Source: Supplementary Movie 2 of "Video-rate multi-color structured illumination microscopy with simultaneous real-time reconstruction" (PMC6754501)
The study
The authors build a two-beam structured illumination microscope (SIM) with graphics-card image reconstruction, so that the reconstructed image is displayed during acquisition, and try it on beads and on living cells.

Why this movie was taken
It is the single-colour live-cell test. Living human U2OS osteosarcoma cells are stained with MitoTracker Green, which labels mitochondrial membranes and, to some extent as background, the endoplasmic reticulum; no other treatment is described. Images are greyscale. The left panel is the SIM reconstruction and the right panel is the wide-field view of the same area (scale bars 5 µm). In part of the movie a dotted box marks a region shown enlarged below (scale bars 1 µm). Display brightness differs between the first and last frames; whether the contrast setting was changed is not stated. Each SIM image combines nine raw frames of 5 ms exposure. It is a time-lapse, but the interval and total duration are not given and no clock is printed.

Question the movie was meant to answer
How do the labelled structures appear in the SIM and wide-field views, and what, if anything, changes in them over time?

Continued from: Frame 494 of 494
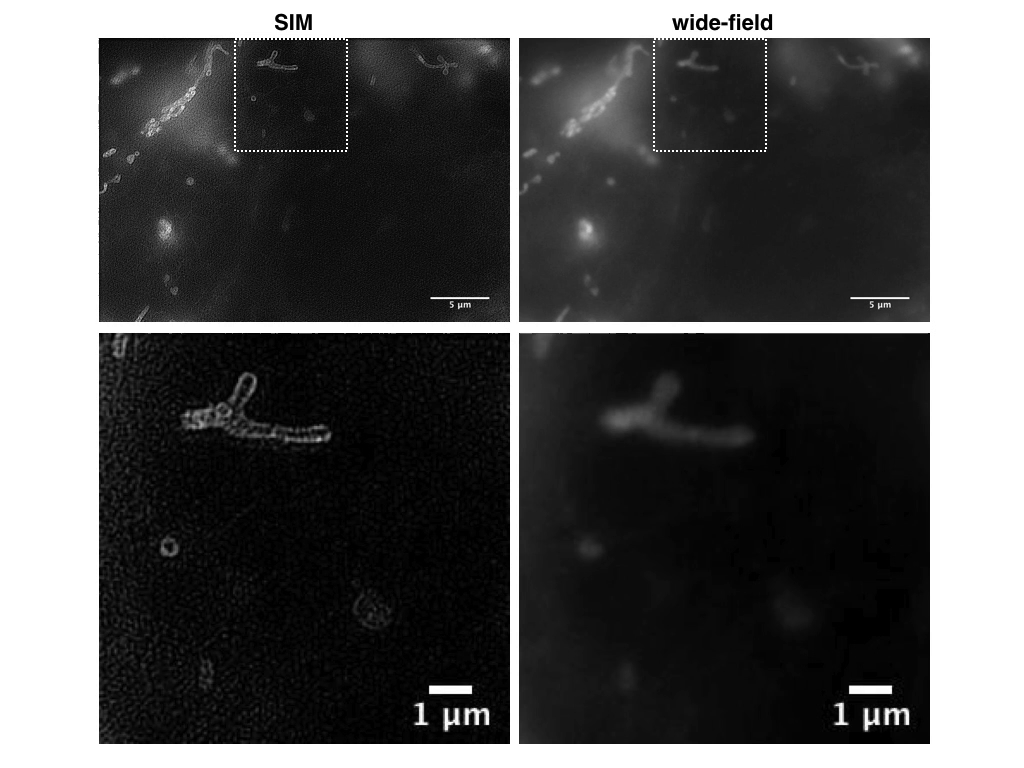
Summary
Mitochondria in these living U2OS cells are membrane-bound tubes and rounded bodies that make ATP, lying among a fainter mesh that is probably tubular ER. Motors, cytoskeleton, membrane tension, fusion and division shape such networks in other work; none of these is labelled here. Times can be given only as frame numbers. The movie holds one image until about frame 247, shows 54 new images between frames 248 and 430, each held three or four frames, then holds the last one, so stillness at either end says nothing about the organelles. While the series runs, MitoTracker Green signal falls steadily, most likely by bleaching, and the mesh fades after a new ER-like loop has formed. A thin mitochondrion at the lower left shortens and thickens between about frames 290 and 321 and stays so. The Y-shaped mitochondrion spreads into a triangular, sheet-like body between about frames 320 and 345, and is branched and tubular again by frame 425, with its left and upper arms still shorter than before. Its arms stay joined, and no fusion or division is seen in the enlarged region. The mottled neighbour loses its corners by frame 304 and stays rounded; the ring barely moves.

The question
The movie answers the appearance part clearly for mitochondria. In SIM they show two bright edges around a darker core, and the small body is a ring; wide-field shows solid rods and a filled spot (frames 161, 304, 494). Frame 1 shows the probable ER threads more distinctly in SIM, but their identity rests on shape. Internal bars are not reliably cristae, since many come and go between successive images. The change part is answered partly: the Y-shaped mitochondrion compacts and largely recovers (frames 304, 366, 425), another shortens without recovering, most others hold position, and signal falls throughout the running series. Without an interval, rates cannot be given, and the causes are unresolved. ER dynamics are answered only early: one side branch becomes a closed loop (frames 242 to 256) while nearby main threads and junctions stay; later the mesh is too faint.

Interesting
First, the Y-shaped mitochondrion compacts and then largely recovers while its signal keeps falling. I am confident of the shape change, not its cause: flattening into a sheet, transient swelling or changing cytoskeletal pull. Its angular outline and low signal per area favour flattening. Volumetric imaging with labelled microtubules, a potential dye and varied light dose would separate these.

Second, mitochondria respond differently: the lower-left one shortens and thickens for good, the mottled body rounds and never becomes tubular, and the ring keeps its form. This could reflect different health, attachment or light dose. I am confident of the shortening and moderately sure of the rest, given the weak signal. Matrix and outer-membrane markers imaged in three dimensions, with a less-illuminated control, would test it.

Third, signal loss is uneven but follows position: background haze keeps about 60 to 70% of its early signal near the upper-left edge and about 20% in the lower centre, grading smoothly between, and mitochondria broadly follow. Uneven illumination is therefore the likeliest reason that the central rods almost vanish while the elongated cluster at upper left stays bright, with early saturation of the cluster adding to the contrast. Confidence is moderate, because no illumination profile is given. Unsaturated imaging with flat-field correction and a potential-independent protein marker would settle it.

